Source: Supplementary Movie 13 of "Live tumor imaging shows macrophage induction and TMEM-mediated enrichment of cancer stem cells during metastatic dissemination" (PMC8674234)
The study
The authors use multiphoton intravital microscopy through an implanted mammary window, with a fluorescent stem-cell biosensor, to follow cancer stem cells in anaesthetised mice and ask how they relate to other cells of the tumor.

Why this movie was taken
It is part of the work on where stem cells lie in the primary tumor. Human MDA-MB-231 breast cancer cells were grown in the mammary fat pad of Rag2-knockout MacBlue mice. All tumor cells carry tdTomato (red); the SORE6>GFP sensor (destabilised GFP, green) reports Sox2/Oct4-type activity, so stem cells look yellow or green. Macrophages express cyan fluorescent protein (cyan); blood vessels are gray (injected far-red label), and the dashed white lines appear to outline them. The paper does not explain the darker blue signal. Single panel, scale bar 50 µm; the clock runs from 00:00 to 01:07, apparently hours:minutes, in 29 frames (about 2.4 min apart if evenly spaced).

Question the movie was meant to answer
Where are sensor-positive and sensor-negative tumor cells relative to blood vessels and macrophages, and how do these cells behave over time?

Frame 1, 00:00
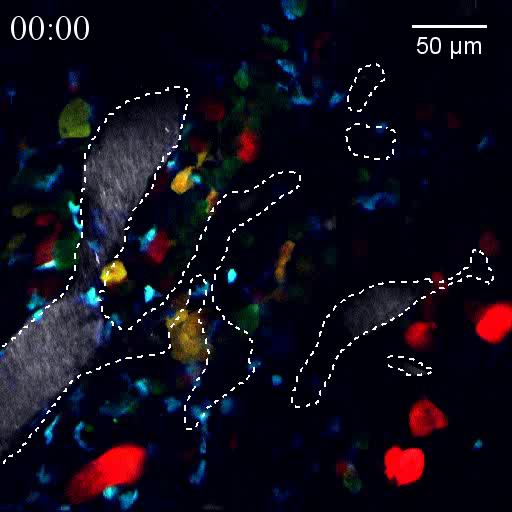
This is a living mammary tumor in which human breast cancer cells share tissue with mouse vessels and macrophages, and the host's lack of mature T and B cells allows the graft to persist. All tumor cells carry tdTomato, but only those with Sox2/Oct4-type activity drive the SORE6 sensor. Because its GFP is destabilised, the signal should fade within hours of that activity stopping. Vessels deliver oxygen and provide a route for dissemination; in other mammary tumor work, perivascular macrophages guide tumor cell migration and help them enter blood. The experiment asks whether stem-like cells occupy that neighbourhood and behave differently there.

At the start, a large vessel, roughly 50 µm across at its widest, holds plasma label, while several outlined branches hold little, perhaps because they are poorly perfused or out of focus. A compact sensor-positive cell sits against the wall where this vessel narrows, with a CFP macrophage just below it; others lie nearby and beside the adjoining branch. Macrophages, many small and irregular, line the wall and scatter through the stroma. Sensor-negative cells occur here too, but several of the brightest lie farther off, some around the smaller vessel. One frame shows proximity only, not attraction, movement or vessel entry.

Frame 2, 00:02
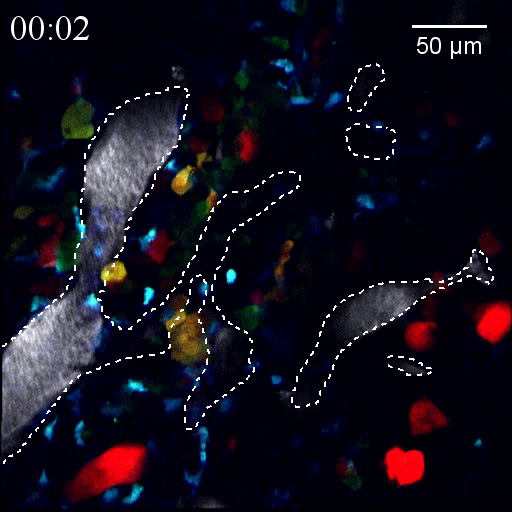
More plasma label is now circulating through the imaged vessels: it brightens in both the large vessel and the smaller one, while the tumor cells keep nearly the same brightness. A shared rise fits freshly injected label still mixing into the blood better than a local change in flow, though a small focus shift could contribute. Faint label also appears in the small vessel's far tip and perhaps in the central branch, so some branches I suggested were poorly perfused may simply have been filling.

The sensor-positive cell at the narrowing stays against the wall, with the CFP macrophage still just below it. Sensor-negative cells also hold their places. Some macrophages change outline, including one on the opposite wall, as would be expected if they are probing locally with protrusions. A CFP spot overlapping the narrow lumen looks more compact, but whether that cell is inside the blood, perhaps a monocyte, or on the wall is unclear.

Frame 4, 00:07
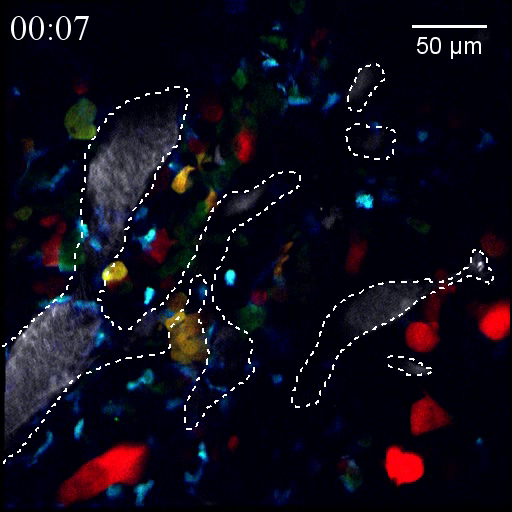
The macrophages are reshaping faster than the tumor cells are moving. The CFP macrophage below the sensor-positive cell goes from compact to elongated, and by 00:07 a thin CFP band spans the narrowing almost wall to wall, apparently joined by a neighbour on the opposite side. These cells are probably spreading over the vessel surface, though a slight depth change could bring more of the wall into view. The CFP spot over the lumen stays nearby for five minutes, so it is not drifting freely in blood; it is attached inside or lies on the wall.

The sensor-positive cell at the narrowing holds its place. Another beside the upper vessel draws into a tapered shape without clear travel, suggesting local shape change.

Plasma label falls by nearly half in both main vessels and nearly vanishes at the narrowing, as a small tracer leaving the blood would. Yet it appears in the central branch and small upper profiles. A slow depth drift probably explains that, because a sensor-positive cell in the stroma fades from view as a sensor-negative cell near the small vessel comes into it.

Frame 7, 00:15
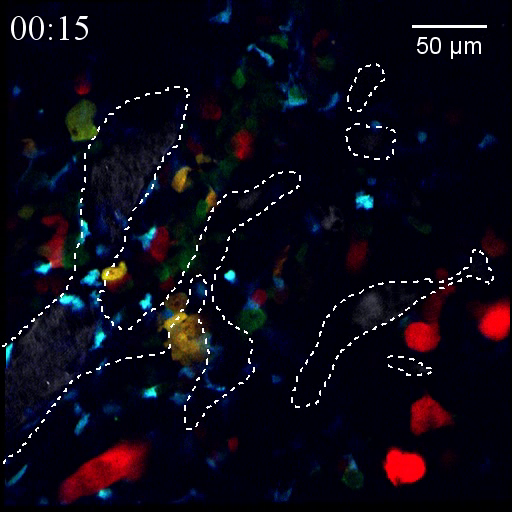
Macrophages are gathering, or coming into view, around the narrowing, and one now lies almost against the sensor-positive cell. A small CFP patch appears beneath that tumor cell by 00:12, and a bright, compact macrophage sits beside it, across the narrow lumen, at 00:15. Another brightens under a sensor-negative cell just outside the opposite wall. The band I described as joined macrophages has become separate, compact cells, so its continuity was temporary or came from overlapping processes. The fainter CFP spot over the lumen remains nearby, again suggesting attachment.

The sensor-positive cell stays in place but changes from rounded to curved, with a darker center. It may be remodelling its cortex or being pressed by neighbors; contact with a macrophage cannot be shown in one plane.

Plasma label fades steadily in both main vessels, to about a quarter of its 00:07 level in the lower large vessel, without visibly building up in the tissue. That argues against a large leak and fits clearance from the blood. Most tumor cells keep their outlines and brightness, so a focus drift cannot explain the fade, and real macrophage crawling becomes likelier.

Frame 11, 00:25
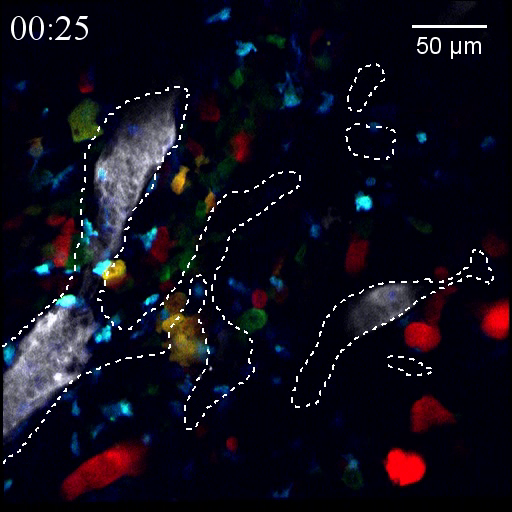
The macrophage at the narrowing settles against the sensor-positive tumor cell, and fresh plasma label now shows the blood path beside this pair. At 00:17 the macrophage stretches across the narrowing; by 00:20 its CFP separates into a part overlapping the tumor cell's edge and another at the opposite wall, either one cell retracting or two parting. The first stays pressed there through 00:25, while the tumor cell rounds slightly but holds position. This looks like local crawling and contact, though one plane cannot prove touching or signalling. Such pairing is not special to stem-like cells: another macrophage has kept beside a sensor-negative cell in the nearby stroma since 00:00.

Plasma label dwindles until 00:22, then surges in the large and smaller vessels within one frame while tumor cells barely change. Clearance followed by a second injection is the likeliest cause. The central branch stays dark, so it may be poorly perfused, late to fill or out of plane. The labelled stream threads past the macrophage, inside the drawn outline, suggesting this cell sits on or outside the wall, rather than drifting in blood.

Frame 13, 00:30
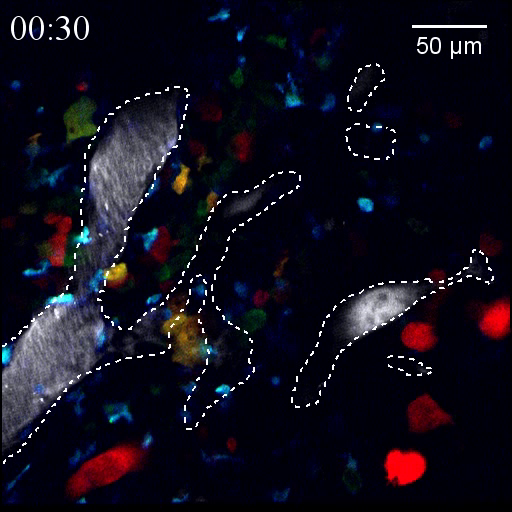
Freshly labelled plasma spreads through the large vessel and then reaches smaller ones. At 00:25 dark, cell-sized gaps mottle the label in the large vessel, as slow blood cells or incompletely mixed tracer would; by 00:30 the lumen is evenly and finely streaked, as expected when cells move during the scan. The smaller vessel keeps brightening, with round gaps, after the large one has peaked, so it is probably fed by a slower path. The central branch's lower pocket fills at 00:27, also late, while the tumor cells hold steady. By 00:30 the pocket dims as the branch's upper arm and the side branch light up, but a sensor-negative cell near the small vessel vanishes in the same step. A depth shift therefore explains this swap better than a change in perfusion.

Macrophages keep reshaping. The one beside the sensor-positive cell dims and lengthens along the wall, reducing their overlap, while the tumor cell stays put. Another flattens on the opposite wall. A separate CFP spot, first seen inside the upper part of the large vessel at 00:25, shifts about 12 µm by 00:27 and is then gone; it may be a monocyte crawling along the vessel before detaching or leaving the plane.

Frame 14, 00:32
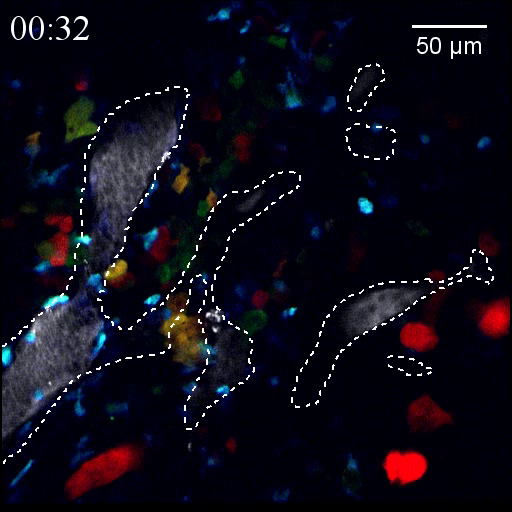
Plasma label is clearing again while the sensor-positive cell at the narrowing stays put. Label falls by about a third in the large vessel and by more than half in the smaller one, which loses its round gaps and becomes evenly dim. The side branch beside the sensor-positive cluster goes dark as the central branch's lower pocket reappears. This swap reverses the one at 00:30 and the sensor-negative cell near the small vessel begins to return with it, so the tissue has probably moved back in depth; it is not good evidence that blood was rerouted.

A bright, granular, cell-sized cluster appears at the neck of the central branch. It could be a phagocyte loaded with label or a clump of blood cells or platelets; one frame cannot tell.

The macrophage beside the sensor-positive cell pulls back into a compact shape just below it, so its lengthening was temporary. Other CFP cells brighten along the large vessel's walls, either crawling in or entering the plane. The tumor cell becomes more oval without leaving the wall.

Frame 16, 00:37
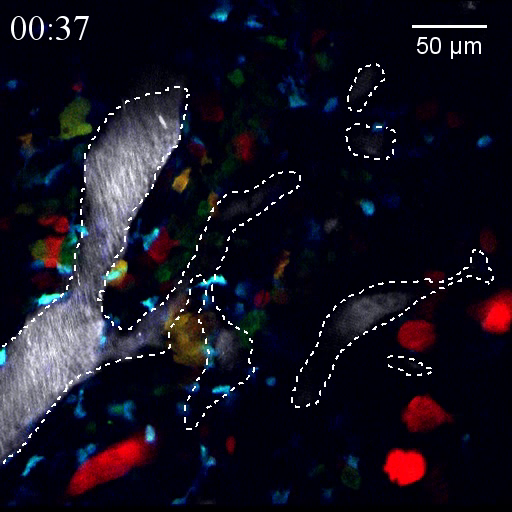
New plasma label arrives as a macrophage comes to overlap the sensor-positive cell. Label fades until 00:35, then rises about four- to fivefold in the large vessel by 00:37 and doubles in the smaller one, so another injection is likely; fine streaks suggest fast flow. The tissue also shifts in depth at this step. The sensor-negative cell near the small vessel disappears, while the orange-toned sensor-positive cell seen in the stroma at the start returns. The side branch and a fuller narrowing therefore become visible partly because the plane now cuts them, and need not have just regained flow.

The macrophage below the sensor-positive cell stretches toward it by 00:35; by 00:37 CFP overlaps the tumor cell's vessel-facing side and the spot below is gone. It probably crawled about 10 µm, though the new plane could be showing another part or another cell. The tumor cell stays in place. A compact macrophage also shines at the tip of the long sensor-negative cell, so non-stem cells have such neighbours too.

The granular cluster vanishes by 00:35, making a settled phagocyte less likely than a passing clump of cells or platelets. A compact label-bright body about 6 µm wide beside a CFP cell on the large vessel's wall is equally brief, visible only at 00:35.

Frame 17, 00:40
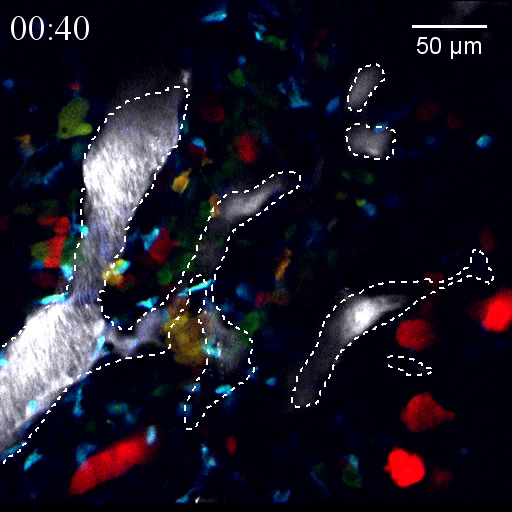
The new pulse of plasma label now appears throughout the vascular network: the large vessel, smaller vessel, central branch's upper arm and isolated upper profiles all brighten, while most tumor cells hold steady. The smaller vessels gain most of their label only now, after the large vessel's first jump at 00:37, as expected if they are fed by a slower path. The smaller profile below the small vessel still stays dark. The small vessel's thin far end is dark too, but it has probably left the plane with the sensor-negative cell that lay nearby. In the side branch, label follows a narrow, winding path around dark scallops, perhaps unlabelled cells along the wall or a slightly different plane.

At the narrowing, the macrophage's CFP moves several micrometres from the sensor-positive cell's vessel-facing side to its tissue-facing side. More of the tumor cell now shows against the vessel, probably because the macrophage crawled around or over it and the tumor cell reshaped. It stays at the wall, and neither cell visibly enters the blood. Another macrophage lengthens at the side branch's mouth.

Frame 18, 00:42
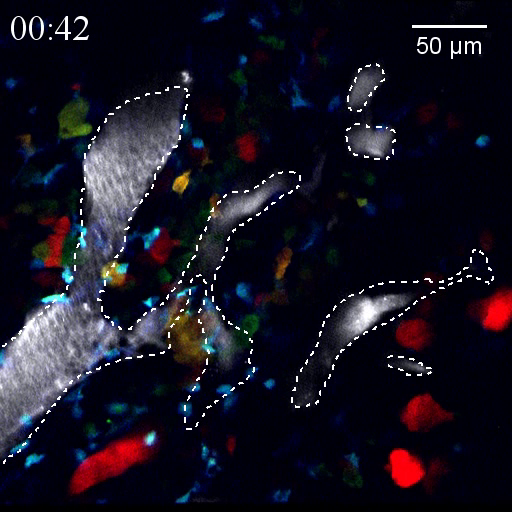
The pulse of plasma label appears to be leaving the large vessel while still reaching the tumor's smaller vessels. The large vessel dims, but the smaller vessel stays bright, its label extends farther toward the thin end, and the small profile below it, dark at 00:40, now fills. A faint link also appears between the upper profiles. This delay strengthens the idea that these paths fill later through slower or longer routes. Fine streaks remain in the large vessel, so its dimming probably reflects clearance rather than stopped flow.

The sensor-positive cell at the narrowing rounds up but stays on the wall. Its macrophage becomes more compact on the tissue-facing side, with a small CFP spot at the vessel-facing edge, perhaps a remaining process. A macrophage on the opposite wall lengthens along the vessel, while CFP at the side branch's mouth shifts roughly 10 µm inward, fitting crawling, although replacement by another cell is possible.

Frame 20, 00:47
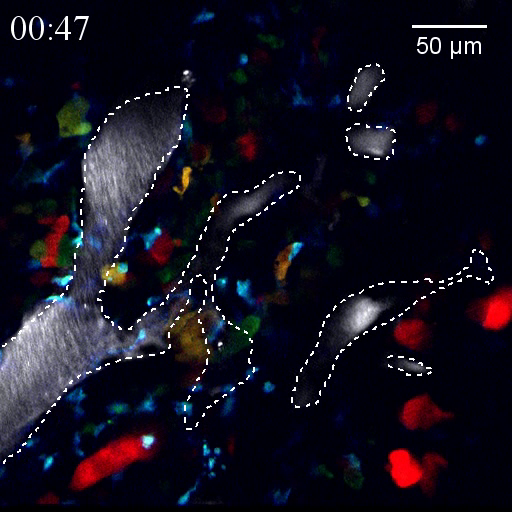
A CFP cell is crawling into the side branch while another, below the central branch, breaks into pieces. The CFP cell at the branch's mouth barely advances by 00:45, then its front moves about 16 µm inward by 00:47, leaving a thin tail. That stretched form strengthens the case for crawling over replacement. MacBlue mice mark blood monocytes strongly [PMC4521583], so it could be patrolling inside the vessel or following its outer wall. Below the central branch, a CFP body that was two-lobed at 00:40 separates into several round pieces by 00:47, as an apoptotic phagocyte would; loose vesicles are another possibility.

In the stroma, a small CFP patch beside the orange-toned sensor-positive cell becomes a bright cap by 00:47, while the tumor cell curves but stays put. The sensor-positive cell near the upper vessel thins and bends, probably by protrusion. The pair at the narrowing holds.

Plasma label falls in the smaller vessel and the central branch too, as expected when the late-filling pulse clears. As the lower pocket loses its label, a sensor-positive cell at its edge, rounded until 00:35, now extends into the pocket's drawn outline. It may be spreading along or pressing on the wall, or label and depth may have hidden this part; entry into blood is not shown.

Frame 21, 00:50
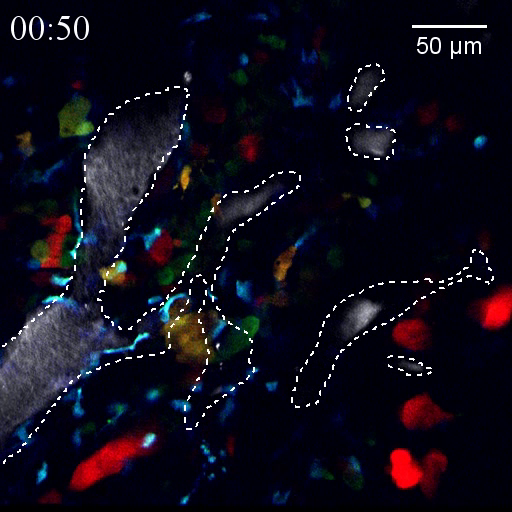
Plasma label keeps clearing as macrophages come to dominate the side branch. Its label nearly vanishes while the large vessel only dims, and a bright CFP crescent now curves around the near edge of the sensor-positive cluster. The CFP cell crawling inward sharpens into a thin ribbon roughly 40 µm long, but its front hardly advances, so the fast step at 00:47 has slowed. The cluster also looks clearer, so the plane may have shifted from the branch's lumen to its wall. That would make both CFP cells wall-associated, but reduced flow is also possible.

In the stroma, the macrophage capping the sensor-positive cell stretches into a thin strand pointing away, probably withdrawing or probing elsewhere. The tumor cell fills out but does not follow. The pair at the narrowing holds. A round dark gap several micrometres wide near the large vessel's wall may be an unlabelled blood cell, slowed or adherent there.

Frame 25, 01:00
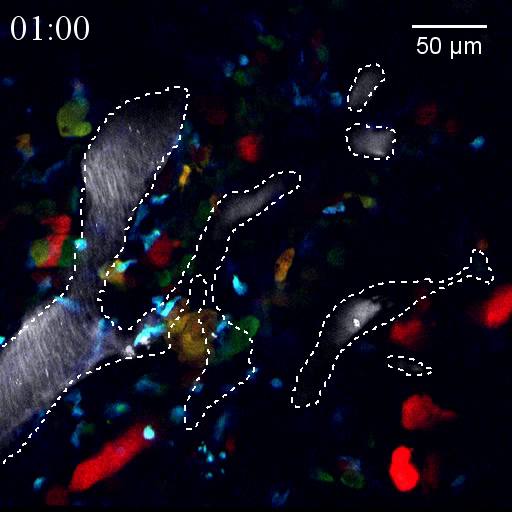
The CFP cell in the side branch finishes its crawl by pulling in its rear. Its front reaches the crescent-shaped macrophage at the sensor-positive cluster around 00:55 while its tail still reaches the branch mouth. The tail then retracts about 20–30 µm, leaving a compact body against the cluster by 01:00. Stall-then-step movement is typical of crawling leukocytes.

In the stroma, the macrophage that capped the orange-toned sensor-positive cell detaches and moves to beside another sensor-positive cell. This confirms withdrawal; the tumor cell it left stays put.

Plasma label fades until 00:55, then surges in the large and smaller vessels by 00:57, probably another injection; the central branch's upper arm brightens only by 01:00, again fitting slower supply. Label re-enters the side branch but tapers to bright clumps at the CFP cell. Aggregates could be caught there, the cell could be taking up label, or both; whether it blocks the lumen is uncertain. The sensor-positive cell at the narrowing holds as its macrophage extends a process away.

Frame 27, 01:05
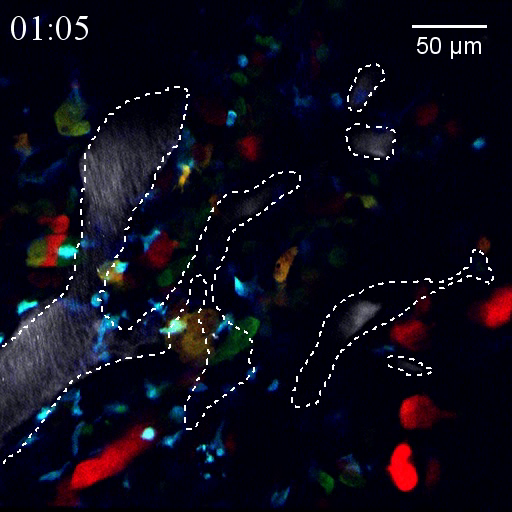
The CFP cells in the side branch converge on the sensor-positive cluster, and one comes to overlap its edge. At 01:02 the compact body and the crescent above it join into one forked shape; by 01:05 there is a single bright body roughly 15 µm further in, with fainter fragments behind. Either the crawler advanced onto the cluster or one of the two left the plane. The cluster itself does not shift.

The bright clumps beside the crawler are gone by 01:02, replaced by a thin winding stream of plasma label. They were probably passing aggregates, so my suggestion of uptake by this cell looks weaker. Label then fades in all the main vessels, fitting clearance of the last pulse.

Below the central branch, a stretched CFP cell reaches the round fragments left by the one that broke up, and by 01:05 its tip meets them. A phagocyte may be arriving to clear debris, though no piece is seen being engulfed. Beside the upper vessel, a macrophage moves about 8 µm off the wall onto a sensor-positive cell. More CFP bodies appear along the walls near the narrowing, by crawling or a small depth shift. The sensor-positive cell there stays put as its macrophage retracts its process.

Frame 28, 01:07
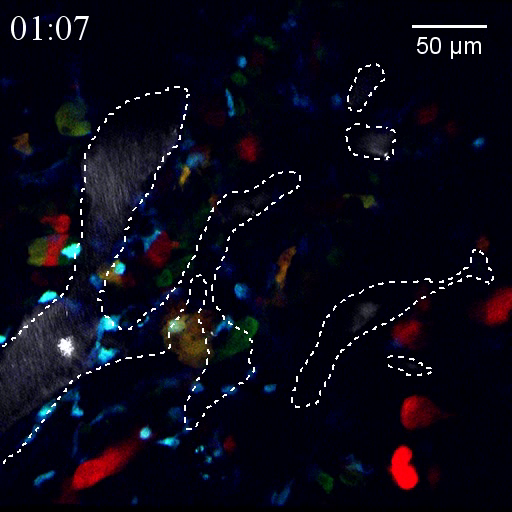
A label-bright body about 10 µm across appears inside the large vessel as the last pulse of plasma label keeps clearing. A particle carried by fast blood would smear during the scan, so this one was probably slow or briefly arrested. It could be a platelet or cell clump, or a leukocyte loaded with label.

Two macrophages, or two ends of one, condense on opposite sides of the side branch's mouth, joined by a thin CFP bridge about 20 µm long, while label nearly vanishes beyond them. They may drape over the wall; obstruction is not shown. The CFP body at the sensor-positive cluster loses its tail and dims. Tumor cells across the tissue dim by about a quarter in the same step, so a depth shift probably contributes to that, and to the thinner look of the stromal sensor-positive cell, which keeps its length and place.

The sensor-positive cell at the narrowing ends within about 3 µm of where it began, its macrophage now rounded beside it. Over 67 minutes, macrophages crawled and many changed partners, yet one stayed beside the same sensor-negative cell throughout. The followed stem-like cells mainly changed shape, one by extending into the outline of the central branch's pocket, and none visibly entered blood.

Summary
This tumor combines largely stationary cancer cells, mobile macrophages and vessels that fill at different times. The SORE6 sensor distinguishes Sox2/Oct4-active cancer cells, while the plasma label follows blood supply. From 00:00, a sensor-positive cell sits at the large vessel's narrowing. It changes shape but ends within about 3 µm of its start. Its dimming includes a similar fall in tdTomato, and its GFP-to-tdTomato ratio drops only slightly, so loss of stem-like activity is not shown. CFP macrophages reshape within minutes: one presses against that cell by 00:25, overlaps it at 00:37 and then shifts around it. Between 00:42 and 01:00, another CFP cell appears to crawl along the side branch toward the sensor-positive cluster in stalls and steps, while a stromal macrophage caps a sensor-positive cell, then leaves. Plasma label surges near 00:25, 00:37–00:40 and 00:57, with steady clearance between, probably after repeated injections. Depth shifts, notably at 00:30 and 00:37, account for much of the apparent switching of the side and central branches. From 00:37 a sensor-positive cell extends into the outline of the central branch's lower pocket, but no tumor cell visibly enters blood.

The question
The movie answers this partly. Sensor-positive cells occur at the large vessel's narrowing, beside its upper part and around the side branch, often near macrophages (00:00, 00:25, 00:37). Others lie in stroma away from the large vessel. Sensor-negative cells also border vessels and macrophages, though several of the brightest lie farther from the large vessel. One keeps a macrophage beside it for all 67 minutes, and another has one at its tip from 00:37. This suggests a shared neighborhood, not an exclusive stem-cell niche. Macrophages move and change partners, while followed tumor cells of both classes mainly change shape. One uncounted field in a single plane cannot establish enrichment, true contact, or a behavioral difference between sensor-positive and sensor-negative cells. CFP may also miss macrophages: in a MacBlue skin tumor model only about 10% of tumor macrophages expressed it [PMC4138162], so cells without a CFP neighbor may still have a macrophage nearby.

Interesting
First, a CFP cell below the central branch probably dies. A connected body at 00:37 becomes lobed by 00:42 and separates into several round pieces by 00:50, which hardly move until the end, while nearby tumor cells stay in view. A second CFP cell stretches to them by 01:05, perhaps to clear debris. Confidence in the breakup is moderate to high, in apoptosis moderate and in engulfment low; a phagocyte's vesicles could look similar. Z-stacks with a caspase reporter or annexin V would test it.

Second, some small vessels fill and clear later than the large vessel, notably at 00:40–00:50 and again at 00:57–01:00, when the tumor plane is fairly steady. Slow or indirect routes could create changing oxygen supply around the tumor cells. Confidence in the delay is moderate to high, and in any oxygen effect low. Timed injections, line-scan velocity and hypoxia reporters would test this.

Third, label-bright bodies appear briefly, including a cluster at 00:32, clumps at 01:00 and a roughly 10 µm body in the large vessel at 01:07. They could be platelet or cell aggregates, label-loaded leukocytes, or clumped label. Their presence is clear; their identity is uncertain. Faster imaging with platelet and leukocyte labels, plus a second plasma tracer, could separate these.

